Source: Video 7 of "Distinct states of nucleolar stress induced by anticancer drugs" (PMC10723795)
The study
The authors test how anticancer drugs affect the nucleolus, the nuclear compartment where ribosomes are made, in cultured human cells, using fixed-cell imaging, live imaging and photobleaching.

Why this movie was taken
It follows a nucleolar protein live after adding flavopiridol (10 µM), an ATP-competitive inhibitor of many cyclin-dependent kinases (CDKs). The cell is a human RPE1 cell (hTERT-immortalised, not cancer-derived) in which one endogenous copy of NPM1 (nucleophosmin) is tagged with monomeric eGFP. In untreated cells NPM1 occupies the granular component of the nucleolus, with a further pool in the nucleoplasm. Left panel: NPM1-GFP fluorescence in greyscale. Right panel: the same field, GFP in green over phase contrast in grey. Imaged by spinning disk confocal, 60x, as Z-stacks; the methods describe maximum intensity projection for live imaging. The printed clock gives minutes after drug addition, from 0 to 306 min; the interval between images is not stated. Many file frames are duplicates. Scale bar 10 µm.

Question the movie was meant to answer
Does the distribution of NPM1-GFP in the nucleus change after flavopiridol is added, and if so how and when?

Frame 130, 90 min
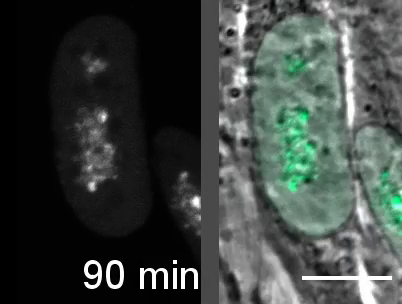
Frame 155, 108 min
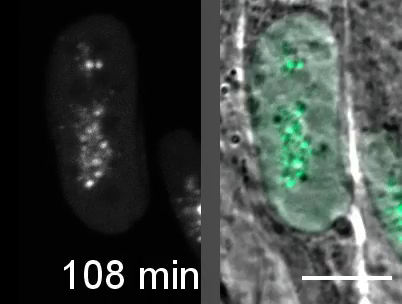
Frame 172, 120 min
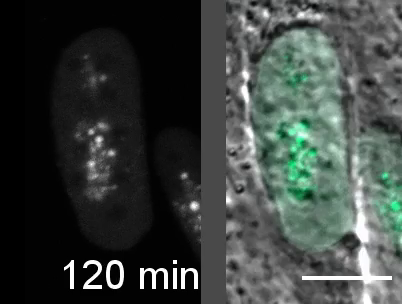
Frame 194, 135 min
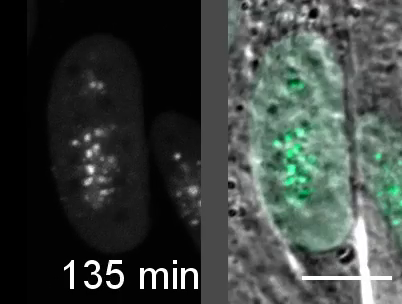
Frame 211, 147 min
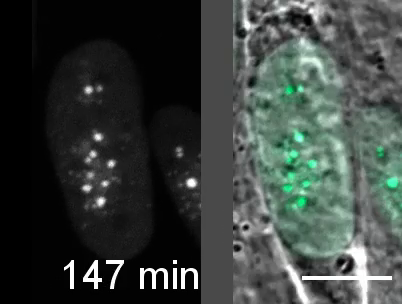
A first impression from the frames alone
NPM1 re-concentrates into bright beads after the granular component has already thinned, suggesting dissolution followed by local re-condensation. Frames: the small nucleolus is a dim patch at 87-90 min, then shows two sharp foci at 102-111 min that are bright by 129-147 min. The long nucleolus goes from a faint mesh at 90 min to round, very bright beads at 129-147 min, while total nucleolar signal keeps falling and the nucleoplasm brightens. Established: NPM1 forms condensates with RNA and arginine-rich partners, and condensates can coarsen. Inference: simple leakage should dim every site, so some sites seem to gain NPM1 locally, as if the remnant changes from an rRNA-filled network into small droplets with a different composition. Changes in imaging depth sharpen some of these frames, so the size of the gain is uncertain.

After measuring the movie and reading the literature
NPM1 remnants round into beads; gain unproven
After a CDK inhibitor is added, most of the nucleolar protein NPM1 leaves the nucleolus and the rest rounds into beads; in one of the two nucleoli of one cell these beads brighten briefly by roughly a fifth, which rounding up or focus could produce without any bead gaining protein.

The test that would settle this, integrated 3D intensity of each bead, cannot be run on a contrast-scaled projection. The tests that could be run partly oppose the finding.

What is seen is a nucleolus that drains while its remainder rounds into beads. In both nucleoli of the one measurable cell, a mesh gives way to round spots. Between 60-84 and 123-156 min the nucleolar excess falls to 0.65, while the bead-scale part of the signal rises 1.33-fold, above its earlier maximum in 11 of 12 images. Fading of a fixed pattern does not do that.

Brightening of the beads themselves was found in one nucleolus of two. In the small one, equal-size best-focus samples rise 1.28-fold in peak and 1.22-fold in flux, but all-image means are only 1.16 and 1.13 (p about 0.05-0.06), and the site as a whole loses 29%. In the large one the bead flux is flat, 0.99. The rise is transient: after 159 min mean small-bead flux is below the starting window. A simulated blob that only contracts, with no added material, gives 1.38-fold flux in a maximum projection. So the data are compatible with local rounding and do not require any bead to gain NPM1.

The proposed order, dissolution then re-condensation, fails. Two foci are visible at about 69-81 min, before the dim patch at 87-93 min. Similar dips come at 114-120, 135 and 159-171 min. The two small beads flicker together (Spearman 0.71 over 21 images) and the large nucleolus does not follow. Changing depth or tilt is the simplest reading; it is inferred, not shown.

Other movies give context, one cell each. NPM1 under CX-5461 brightens strongly, so the measure can detect a gain. Nucleolin under flavopiridol forms droplets and falls from 214 to about 70 without regain. UBF forms beaded strings. There is no second NPM1 movie with flavopiridol, so nothing here replicates.

The source paper already reports the globules, conserved total NPM1, rising nucleoplasmic pool and fast exchange. Fig. 6E displays this cell with its dim 2:00 and bright 2:30 images; Fig. 7 draws GC droplets beside a bare scaffold. No bead intensity course is plotted. Fig. 4 shows lower nascent RNA and rRNA labelling under CDK9 inhibitors, making loss of rRNA partners plausible, and NPM1 can phase-separate in several ways in vitro. Whether bead composition changes is untested.

Verdict: bead formation is real and already published; the added claim shrinks to retention, with brief brightening in one of two nucleoli, and much of the dip-and-return is probably focus.

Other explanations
1. Focus plus projection geometry, no real local gain (about 0.3). For: coupled beads, 22% flicker, and a simulation in which fixed-amount contraction gives 1.38x flux. Against: bead flux is held or up while the site loses about 30-35%, and equal-size best-focus images still rise 1.22-1.28x; contraction itself would still be real local concentration, though not gain of amount.
2. Pre-existing dense foci unmasked as mesh drains (contributor about 0.3; alone 0.07). For: foci at 69-81 min, large-bead raw flux constant. Against: small-bead raw flux above its earlier maximum in 8 of 12 images.
3. True dissolution then re-nucleation from nucleoplasm (about 0.03). Against: foci before the dip, repeated reversible dips, falling site total.
4. Switch to a droplet of different composition (about 0.1 as a mechanism, compatible with the best explanation). Untested here. The paper's fast globule FRAP, which its authors read as weak binding, neither proves nor excludes it.
5. Global display or lamp change: nucleoplasm is steady at 25-26 in 120-156 min, nuclear total 1.03x; dividing by it leaves 1.29x top-hat. Not sufficient.

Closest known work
PMC10723795 (opened, source): nearest. Same cell, same globules, total NPM1 conserved; its CX-5461 movie shows NPM1 concentrating in remnants. Left as new: only the bead-versus-mesh time course, with a brief apparent brightening in 1 of 2 nucleoli of one cell.
PMC5827731 (opened): NPM1 phase-separates in vitro with rRNA, with arginine-rich partners, or alone under crowding; gives plausibility for a composition change, no CDK inhibition.
PMC10513380 (opened, matched passages): Pol I inhibition (BMH-21) makes NPM1 area shrink and round up in live hiPSCs and alters FRAP; different drug, no bead brightening in the passages read.
PMC6265330 (search abstract only): NPM1-SURF6 networks adapt composition.
Older CDK-inhibitor, DRB and Alu-RNA nucleolar-disassembly papers are recalled only; searches did not return them, so novelty against them is unknown.

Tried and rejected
- 87-93 min dip as dissolution: rejected (foci before it; four similar dips; coupled beads).
- Window maxima as evidence of gain: biased by unequal numbers of images and greater late variance; replaced by an equal-size comparison, which trimmed flux from 1.25x to 1.22x.
- General bead gain across the nucleus: rejected, large nucleolus 0.99x.
- Gain in amount: not required, contraction simulation.
- Single-bead tracking: tracks break and swing.
- First nuclear mask merged the neighbour at 138-150 min; replaced by watershed.
- Neighbour nucleus: field drift prevents measurement.
- Literature searches found no report of bead re-brightening; open-access search only.

